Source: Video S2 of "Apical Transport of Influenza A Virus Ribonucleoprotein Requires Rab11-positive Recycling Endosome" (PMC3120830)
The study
The authors follow newly made viral ribonucleoproteins (vRNPs: viral RNA, polymerase and nucleoprotein NP) in the cytoplasm of infected MDCK (canine kidney) cells, and test which cell machinery handles them.

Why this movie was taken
It is a control for the live labelling method. Left half: cells mock-infected with heat-inactivated virus. Right half: cells infected with influenza A PR8. Two fluorescent antibodies were delivered together into the cells with a protein transfection reagent at 3.5 h after infection. Red: anti-NP mAb61A5, which prefers viral RNP complexes to free NP. Green: non-specific mouse antibody, included to flag antibody clumps or non-specific uptake, which can carry both labels and look yellow. Spinning-disk confocal, 60x objective, from about 7 h after infection; red and green taken alternately, 500 ms per image, then merged, for 24 s (clock printed). Bleach and contrast corrected. No scale bar.

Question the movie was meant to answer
How do the red and green signals compare between mock-infected and infected cells, and how do they behave over time?

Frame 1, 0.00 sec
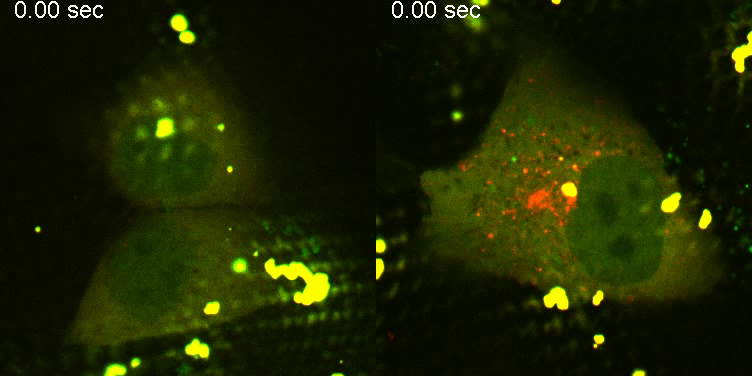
Influenza builds its genome in the nucleus, where polymerase and NP package each viral RNA into a vRNP. The vRNPs are then exported through nuclear pores and must reach the plasma membrane for budding. In other work, exported vRNPs gather near the microtubule-organising centre and ride Rab11-positive recycling endosomes outward [PMC4926185]. This control asks whether delivered anti-NP antibody marks those complexes in living cells, and whether they move as such cargo should.

At about 7 h, the infected cell appears to be in the export phase. Its cytoplasm holds roughly 70 distinct puncta carrying anti-NP with little control antibody, plus a dense cluster beside the nucleus, probably vRNPs gathered around the pericentrosomal recycling compartment, though no organelle marker confirms this. The mock-infected cells took up both antibodies, seen as cytoplasmic haze, but show no comparable population (about one faint anti-NP speck between them), so the puncta depend on infection rather than on delivery. Large bodies carrying both antibodies occur in both conditions and are probably aggregates or reagent-bound material.

The infected nucleus lacks anti-NP puncta, but this does not mean it lacks vRNPs: intact IgG is too large to pass freely through nuclear pores. Its control-channel signal is about as strong as the cytoplasm's, which intact IgG should not produce; free dye, small antibody fragments or autofluorescence are likelier. Whether the puncta move remains to be seen.

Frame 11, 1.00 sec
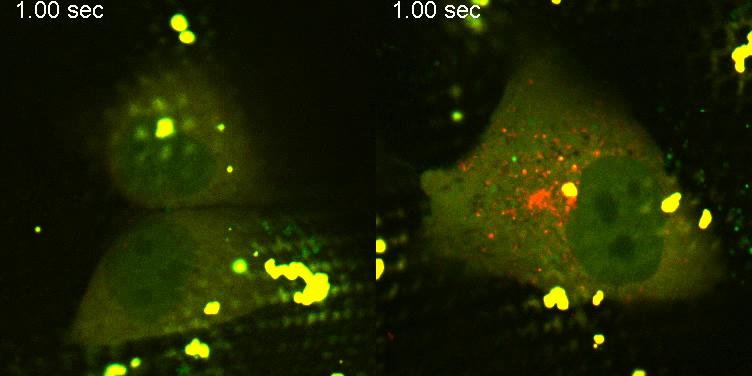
Over this second, most vRNP puncta in the infected cell hold their places, and the dense juxtanuclear cluster keeps its shape, so its bulk is not dispersing. An arm of anti-NP signal still links the cluster to the nuclear edge. Some fainter puncta around the cluster and above the nucleus shift slightly or change brightness; one above the cluster moves about 0.3 µm. One time step cannot separate short hops from jitter or passage through the focal plane.

In other work, motor-driven endosomes run at about 1 µm/s, a distance that should be visible against a nucleus probably 10–15 µm wide. Most puncta are therefore probably tethered, paused or confined. Rab11 vesicles elsewhere alternate movement with stalls, and stall more in influenza-infected cells [PMC6946661], so this stillness is compatible with Rab11 cargo but does not demonstrate it.

Because the two labels are imaged in turn, a fast double-labelled particle could look falsely separated. These near-stationary puncta still lack control antibody, strengthening the case for specific labelling. Large double-labelled bodies stay put in both conditions, and the mock-infected cells gain no anti-NP-only puncta.

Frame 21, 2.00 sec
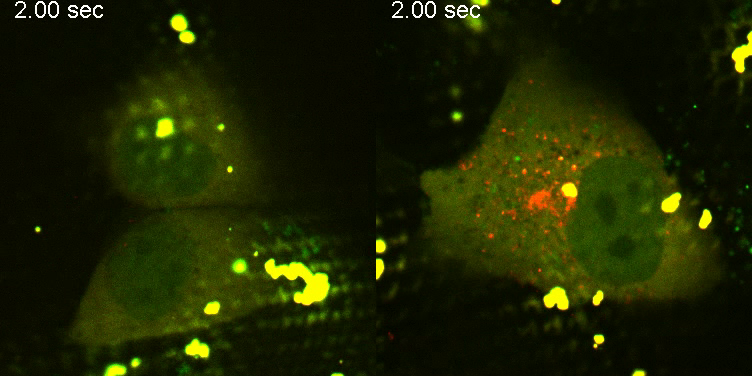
Most vRNP puncta in the infected cell again stay within about their own width of where they were, and the juxtanuclear cluster keeps its bulk, so anti-NP-marked material is still mostly held rather than travelling. Small rearrangements continue among the fainter puncta between the cluster and the nucleus, where the strand-like links look altered. With one new image per second, these could be short hops, jitter or focal drift, and no punctum can be confidently traced on a long directed run.

A punctum carrying mainly control antibody does shift, by probably a few tenths of a micrometre, while nearby anti-NP puncta stay put. It may be an endosome holding non-specifically taken-up antibody. Movement alone therefore cannot identify a vRNP here; the anti-NP-only label and the dependence on infection are what do so.

The mock-infected cells still show no comparable anti-NP-only puncta, and large double-labelled bodies remain fixed in both conditions, as expected of aggregates.

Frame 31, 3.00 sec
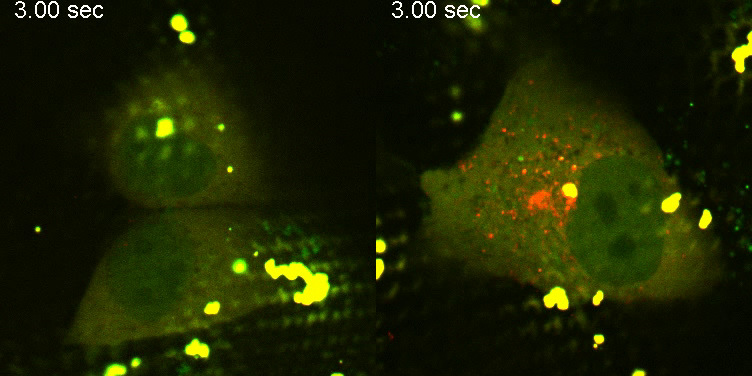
The infected cell is still holding most of its vRNPs in place. The juxtanuclear cluster keeps its position and mass, and the brighter anti-NP puncta can be matched one-to-one across this second. Around the cluster, a few fainter puncta change spacing, and one anti-NP spot beside the upper nuclear edge dims. It may have moved out of the thin optical section, so its loss of signal does not show that the complex came apart.

The control-antibody punctum above the cluster moves again, perhaps 0.5 µm toward the nucleus, while nearby vRNP puncta stay. Neighbours that stay put argue against whole-cell drift and show that local motion is detectable here, so the stillness of most vRNPs is probably real pausing or tethering.

The diffuse antibody haze spares small, round cytoplasmic bodies, probably vesicles or droplets. This suggests that much of the antibody reached the cytosol, where vRNPs are accessible. The mock-infected cells still gain no comparable anti-NP-only puncta.

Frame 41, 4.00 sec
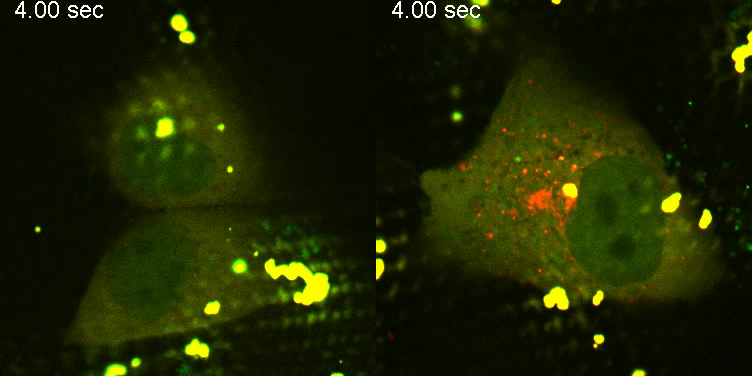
Most vRNPs in the infected cell stay held for another second, while a small subset is rearranged locally. The brighter anti-NP puncta beside the upper nuclear edge and toward the cell margin keep their places, and the juxtanuclear cluster keeps its bulk. The fine strands between cluster and nucleus change outline again, and some fainter puncta above the cluster are respaced. These could be short hops on membranes or the cytoskeleton, but one-second sampling cannot show which punctum went where.

The punctum carrying control antibody now shifts back, perhaps 0.4 µm away from the nucleus, after moving toward it in the previous second. That reversal weakens any reading of its movement as a directed run. Confined jiggling, or an endosome pulled by opposing motors, fits better.

The mock-infected cells still show no comparable anti-NP-only puncta, and the large double-labelled bodies stay fixed in both conditions, so the infection-dependent label persists without evident long-range transport yet.

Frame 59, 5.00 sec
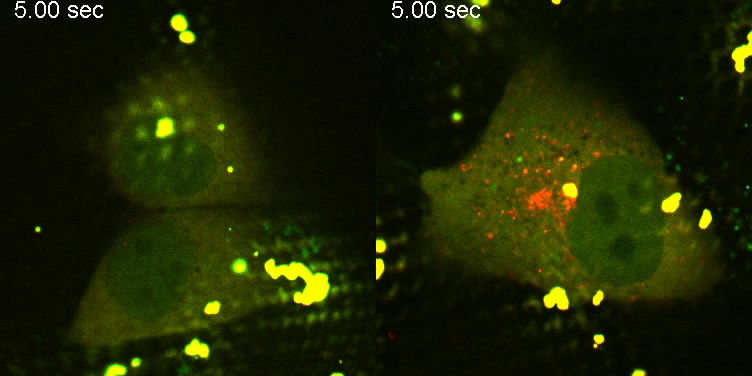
At least one vRNP in the infected cell now makes a larger step. A bright anti-NP punctum near the upper cell margin, fixed for the first four seconds, shifts about 0.8 µm directly toward the juxtanuclear cluster, taking the nucleus as 10–15 µm wide. It comes to lie beside a fainter anti-NP neighbour that stays put. Brighter puncta beside the upper nuclear edge also hold their places, so the whole cell has not drifted. That pace approaches motor-driven transport, perhaps dynein carrying a vRNP-bearing endosome inward, but a single displacement could also be a diffusive hop.

The control-antibody punctum moves much less this time, fitting confined jiggling. A control-only particle beyond the cell edge jumps about 1 µm, so step size alone is not evidence of motors.

The juxtanuclear cluster stays in place, but the arm linking it to the nuclear edge loses its continuous outline and looks more scattered, suggesting a mobile fringe around a retained core. The mock-infected cells still show no comparable anti-NP-only puncta.

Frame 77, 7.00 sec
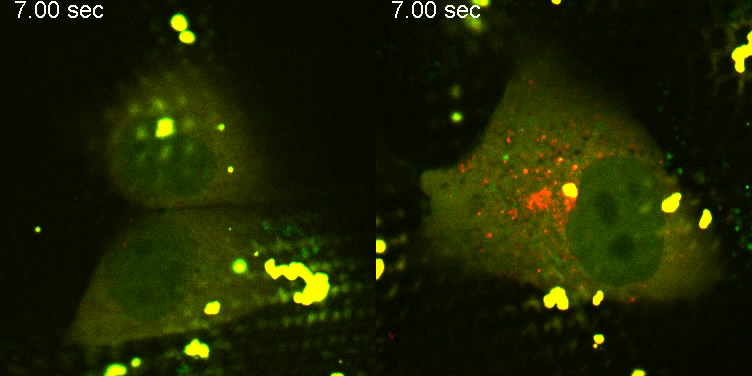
One vRNP in the infected cell continues its inward excursion while most others stay held. The anti-NP punctum that had stepped toward the juxtanuclear cluster moves on in nearly the same direction, about 0.4 µm and then 0.2 µm, leaving its fainter neighbour behind. Three successive inward steps since 4 seconds, each shorter than the last, bring it about 1.3 µm closer to the cluster. A short dynein-driven run that stalls would fit; a complex swinging on a flexible tether is not excluded.

The control-antibody punctum runs the other way, outward, covering perhaps 1.3–2 µm in two updates. I previously favoured confined jiggling, but this persistent step suggests a short motor-driven run, perhaps by an endosome carried by kinesin on a microtubule; diffusion is not excluded. Movement alone therefore cannot identify vRNPs.

A bright anti-NP spot at the upper nuclear edge dims by nearly half in the first second and is slightly clearer in the next, and the punctum in the cell's upper extension, faint at 5 and 6 seconds, brightens again where it sat before. Both probably slipped partly out of focus. The cluster's core persists, its nuclear-side arm now reduced to scattered spots. The mock-infected cells still show no comparable anti-NP puncta.

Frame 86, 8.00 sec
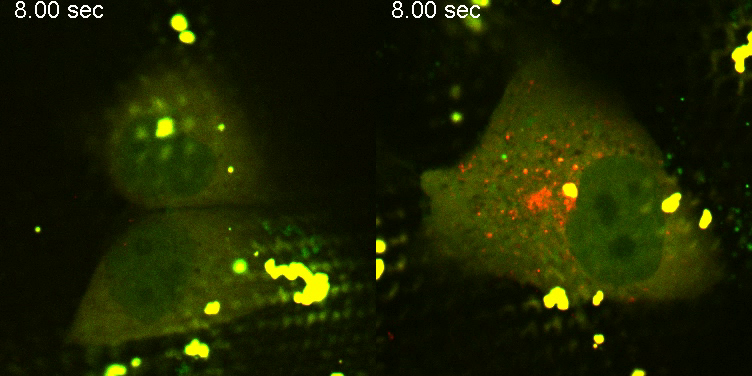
The vRNPs in the infected cell are again mostly held, and the control-antibody punctum that had been running outward now nearly stops, shifting only about 0.2 µm. A run followed by a pause suits an endosome that briefly engages a motor and then detaches or stalls, but diffusion could also produce this sequence.

The vRNP that had been moving inward now reverses: the same anti-NP punctum, above the control-antibody particle, shifts about 0.4 µm away from the cluster, back along the path it came by. The bright puncta beside the upper nuclear edge hold their places, so the reversal is local rather than drift. A vesicle pulled by opposing motors would behave this way, as would a complex recoiling on an elastic tether. The punctum in the upper extension stays where it has been since the start, so its brief fading was not loss of the complex.

The juxtanuclear cluster keeps its core, with only small changes at its fringe, so these seconds show no net redistribution of vRNPs. The mock-infected cells still lack comparable anti-NP puncta.

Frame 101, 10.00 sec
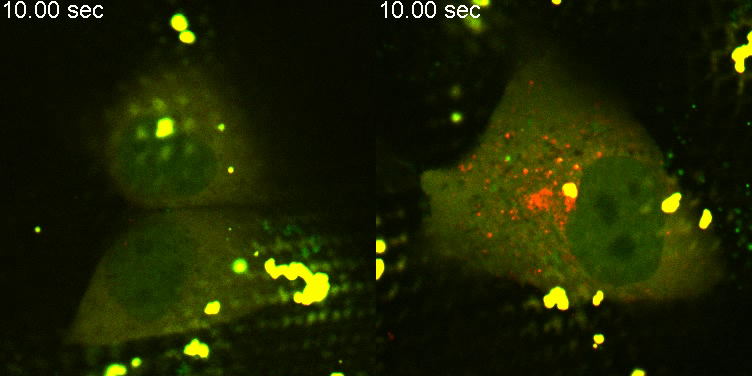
The infected cell still holds nearly all its vRNPs in place over these two seconds. The bright anti-NP puncta beside the upper nuclear edge and toward the cell margin can be matched throughout, the one in the upper extension persists, and the juxtanuclear cluster keeps its core with only slight fringe changes. This again suggests tethering or pausing, with no visible net release from the cluster.

The control-antibody punctum that ran outward now steps back toward the nucleus, roughly 0.4 µm in the first second and much less in the next. Run, pause and reversal would suit an endosome pulled by opposing motors, but recoil of a tethered particle or diffusion would look the same. Beyond the cell edge, a control-only particle jumps perhaps 1.5 µm and then stops, so abrupt steps are not peculiar to vRNP cargo.

The mock-infected cells remain unchanged, without comparable anti-NP-only puncta.

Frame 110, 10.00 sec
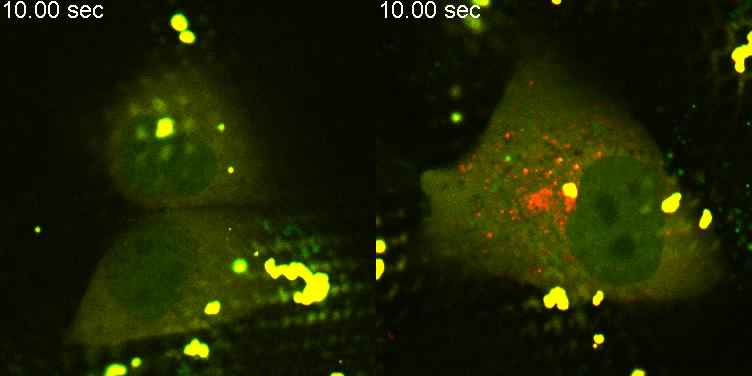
The system shows no resolvable change here: the clock stays at 10.00 sec, the vRNP puncta and juxtanuclear cluster in the infected cell keep their arrangement, and the control-antibody punctum stays where its backward step left it. With no advance of the clock, this adds nothing to the evidence for tethering.

The mock-infected cells do help in reading the label. Two small puncta beside the upper nucleus carry both antibodies, so even without infection, delivery can produce compact, anti-NP-positive spots of roughly vRNP-punctum size. They are probably antibody clumps or endosomes holding reagent-bound antibody. Punctate anti-NP signal alone therefore does not identify a vRNP; the excess of anti-NP over control antibody, seen in many puncta only after infection, does. The faint, evenly spaced patches over that nucleus are probably pinhole cross-talk from the bright aggregate, not antibody that entered the nucleus.

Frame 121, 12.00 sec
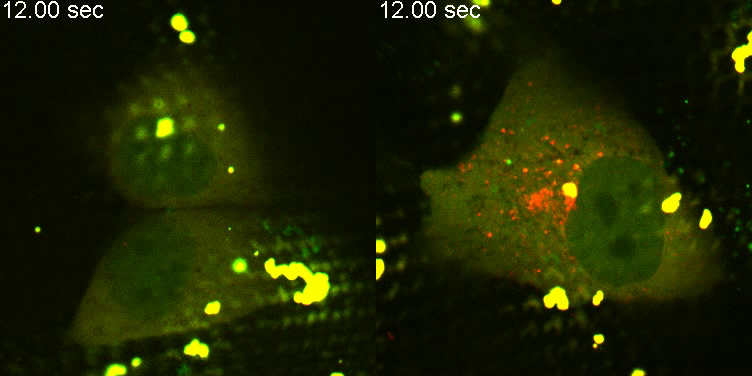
One peripheral vRNP in the infected cell steps outward while most stay held. In the second update, the anti-NP punctum above the control-antibody particle moves about 0.8 µm toward the upper cell margin. This returns it to within about 0.2 µm of where it rested during the first four seconds, before its inward excursion. Its fainter neighbour on the nuclear side was already resolved beside it and barely moves, so two complexes coming apart is a poor explanation. Return to the starting place fits a vRNP held by an elastic tether, or a vesicle shuttled both ways along one track by opposing motors.

The control-antibody punctum also moves about 0.4 µm in that second, but sideways to its earlier path, toward the level of the juxtanuclear cluster. The bright anti-NP puncta at the upper nuclear edge stay put, arguing against whole-cell drift, and the cluster keeps its core.

In the first update almost nothing moves by more than about 0.15 µm, including the jumpy control-only particle beyond the cell edge, so pauses are shared by material inside and outside the cell. The mock-infected cells still lack comparable anti-NP-only puncta.

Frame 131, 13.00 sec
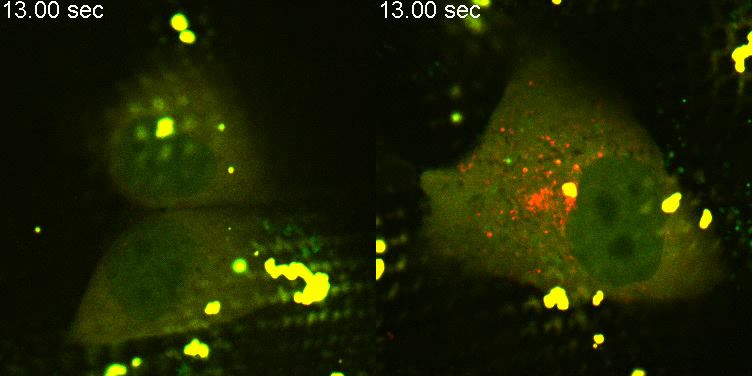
The infected cell keeps most of its vRNPs in place for another second. The peripheral anti-NP punctum that returned outward now holds within about 0.2 µm, a hop followed by a pause. Its fainter companion dims somewhat but stays at the same place, so the two remain separate complexes, the companion perhaps a little out of focus. The pause fits intermittent transport or settling on a tether.

Farther toward the nucleus, in a short chain of anti-NP puncta, two neighbours now lie slightly closer, about 0.8 µm apart instead of 1.0, and a fainter spot beside them becomes separately visible. So small a shift is within what confined jiggling would give.

The control-antibody punctum barely moves after its sideways step, and puncta along the nuclear edge stay put. The juxtanuclear cluster keeps its core. The mock-infected cells still lack comparable anti-NP-only puncta, and their double-labelled spots remain fixed.

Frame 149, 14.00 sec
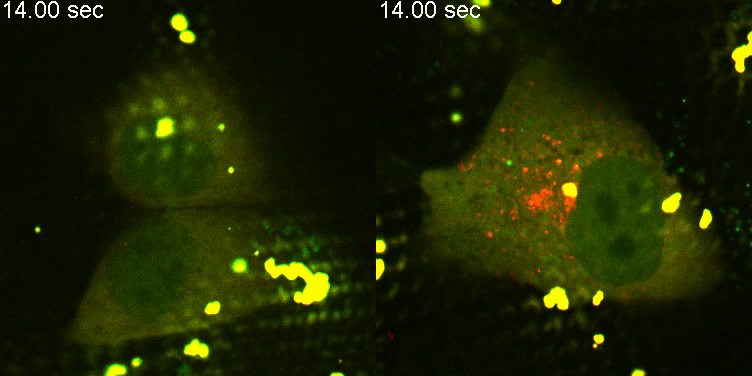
One vRNP in the infected cell makes a clear step while most stay held. In the chain toward the upper margin, the anti-NP punctum nearest the nucleus disappears from its place of the past 13 seconds, and a spot of the same brightness appears about 1.1 µm away from the nucleus, some 0.8 µm from the next punctum in the chain. A short motor-driven hop bringing one vRNP-bearing vesicle to a neighbour would fit; one spot leaving focus as another enters is possible but less likely. The members remain separately resolved, so fusion is unsupported.

The peripheral anti-NP punctum that returned outward stays paused. Its faint companion shifts about 0.4 µm toward the upper margin, leaving the pair about 1.1 µm apart; having been visible throughout, it looks like an independent complex jostling nearby.

The control-antibody punctum creeps perhaps 0.2–0.3 µm toward the cluster, no more than confined motion would give. The juxtanuclear cluster keeps its core while its fringe changes slightly, with no net vRNP release evident. The mock-infected cells still lack comparable anti-NP-only puncta.

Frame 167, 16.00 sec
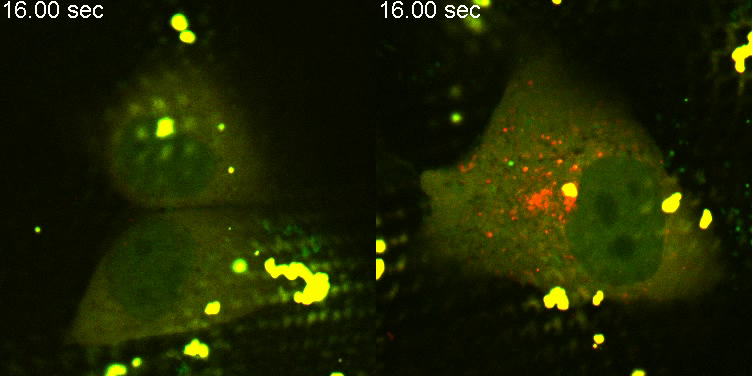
The infected cell continues to hold most of its vRNPs, and the peripheral pair behaves like locally jostling complexes rather than outward cargo. The main anti-NP punctum shifts perhaps 0.3 µm back toward the nucleus over the two seconds. Its companion is about 0.9 µm away at 15 seconds and 1.0 µm at 16, when it dims, so the two are not steadily converging. Staying near the place to which it returned at 12 seconds, the main punctum shows no sustained run toward the membrane. Loose tethering to membrane or cytoskeleton, or opposing motors on two vesicles, would both fit. The dimming is probably a slip out of the thin optical section.

The punctum that joined the chain toward the upper margin stays about 0.8 µm from its new neighbour, so its arrival was not a momentary coincidence, and the two have not merged. The anti-NP puncta along the upper nuclear edge and the short row above the cluster stay in order, so the shifts are local. The control-antibody punctum moves only 0.2–0.3 µm in each second, without a new run. The cluster keeps its core, giving no sign of net vRNP release, and the mock-infected cells still lack comparable anti-NP-only puncta.

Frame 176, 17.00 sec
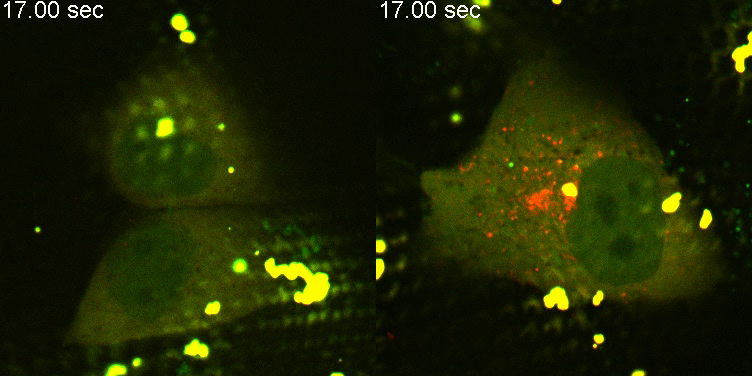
The infected cell holds nearly all its visible vRNPs still for another second. The row above the cluster, the puncta along the upper nuclear edge and the bright one on the far side of the cluster all stay within about 0.1–0.2 µm. Small changes at the cluster's fringe show that this is a new image, so this stillness does count. A complex the size of a single vRNP, free in the cytosol, would probably diffuse several tenths of a micrometre or more in a second. These puncta are therefore probably attached to membrane or cytoskeleton, or are larger assemblies caught in crowded cytoplasm.

The peripheral pair also pauses: the main punctum barely moves and its companion, dim a second ago, is slightly clearer beside it. That fits the companion slipping in and out of focus rather than coming apart. The control-antibody punctum almost stops too, so its mobility remains episodic. The mock-infected cells still lack comparable anti-NP-only puncta.

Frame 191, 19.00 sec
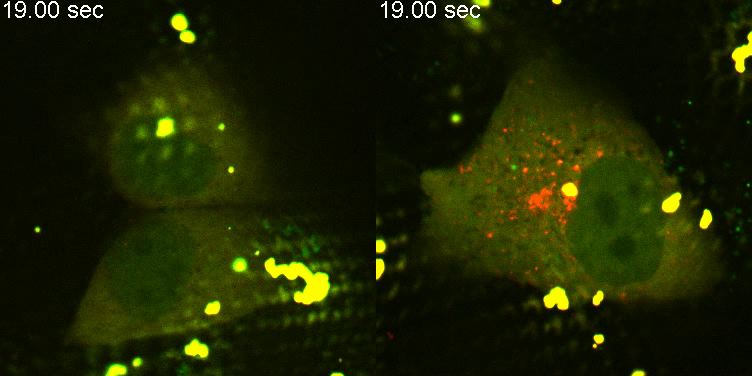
The infected cell makes only local rearrangements while most of its vRNPs stay held. In the chain toward the upper margin, the two puncta nearest the nucleus close from about 0.8 to 0.5 µm at 18 seconds, then lie about 0.7 µm apart at 19. They may be vRNP-bearing vesicles in brief contact, or pieces of one larger assembly, but they stay two-lobed and draw apart again, so fusion is not shown. In the row above the juxtanuclear cluster, the punctum at the nuclear end apparently moves about 0.5 µm toward the nucleus over the two seconds, a short hop by a complex that had been nearly still.

In the peripheral pair, the companion fades again while the main punctum stays put, consistent with another slip out of focus.

The control-antibody punctum barely moves in the first second, then shifts perhaps 0.4 µm toward the cluster and dims, probably moving partly out of focus. Most neighbouring vRNPs do not follow it, so this is its own episodic motion rather than cytoplasmic flow.

The cluster's outline changes but its core persists, with no evident net release of vRNPs. The mock-infected cells show at most isolated faint anti-NP specks, nothing like the infected population.

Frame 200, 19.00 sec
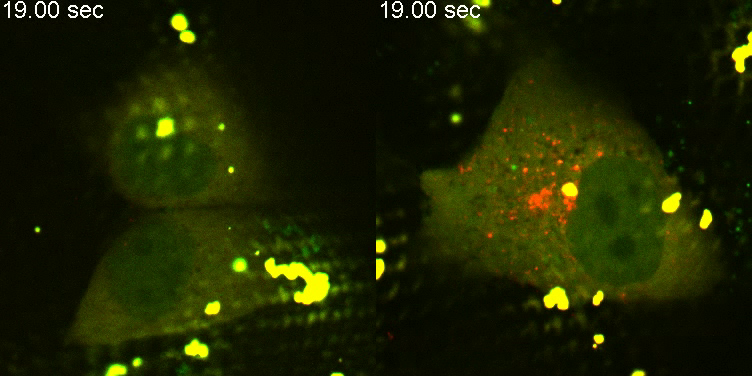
The system shows no resolvable change while the clock stays at 19.00 sec. In the infected cell, the two close anti-NP puncta at the nuclear end of the chain remain separately resolved, the juxtanuclear cluster keeps its core, and the control-antibody punctum stays dim where its last step left it. Without an advance of the clock, this stillness is not further evidence that vRNPs are tethered.

The nuclei help with reading the label. Control-channel signal fills the nuclei of both mock-infected and infected cells at close to the cytoplasmic level, so infection does not cause it. Intact IgG should be kept out, which fits the earlier suggestion of free dye, fragments or autofluorescence. In the infected nucleus it is weaker in a few rounded areas, probably nucleoli, so the signal appears to lie mainly in the nucleoplasm. The contrast that depends on infection remains cytoplasmic: many anti-NP-rich puncta and a cluster, which the mock-infected cells still lack apart from isolated faint specks.

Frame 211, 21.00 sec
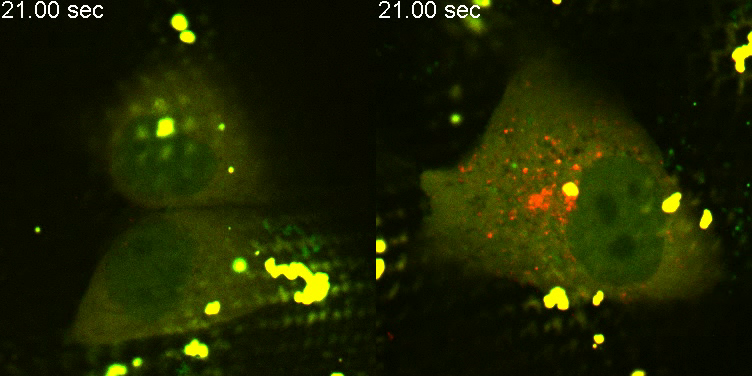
The infected cell keeps most of its vRNPs held over two more seconds, with one rearrangement in the cytoplasm toward the upper cell margin. The short chain of anti-NP puncta there keeps its four resolvable spots through the first second. In the next, the outermost disappears and its neighbour, about 0.7 µm away, brightens, leaving three. Two vRNP-bearing vesicles may have met, as could happen before fusion, but the outermost spot may simply have left focus, so neither transport nor fusion is shown.

The anti-NP puncta along the upper nuclear edge stay within about 0.2 µm, so this is not cell drift. The punctum in the upper extension becomes faint and lies slightly farther into the cell, perhaps 0.4 µm, probably while slipping out of the optical section. The control-antibody punctum shifts only 0.2–0.3 µm, then rests.

The juxtanuclear cluster keeps its core while its nuclear-side fringe changes slightly, still without evident net release. The mock-infected cells show no comparable anti-NP-only population.

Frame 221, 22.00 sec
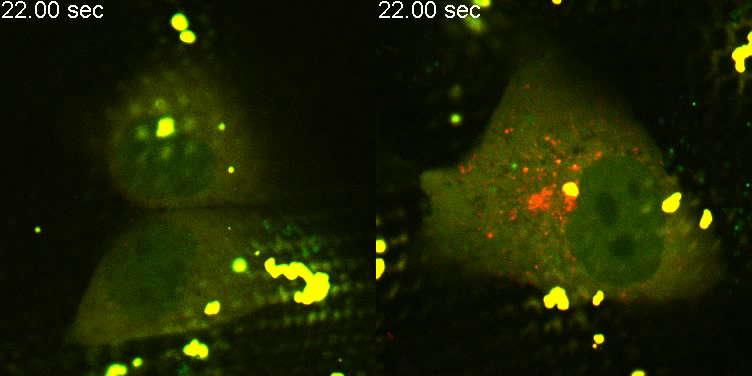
The infected cell goes on holding most of its vRNPs through this second. The bright anti-NP punctum on the far side of the juxtanuclear cluster, the row above the cluster and the shortened chain toward the upper margin all keep their places to within about 0.2 µm. The chain still has three spots and shows no further merging, so the apparent meeting a second ago is still not evidence of fusion.

The punctum in the upper extension becomes clearer again near where it faded. This supports a brief slip out of the optical section rather than loss of the complex, though another vRNP entering focus would look the same. The anti-NP spot at the upper nuclear edge dims somewhat without an obvious step, probably also a small change in depth.

The control-antibody punctum rests. The cluster keeps its core with slight fringe changes, so no net release is evident, and the mock-infected cells still lack a comparable anti-NP-only population.

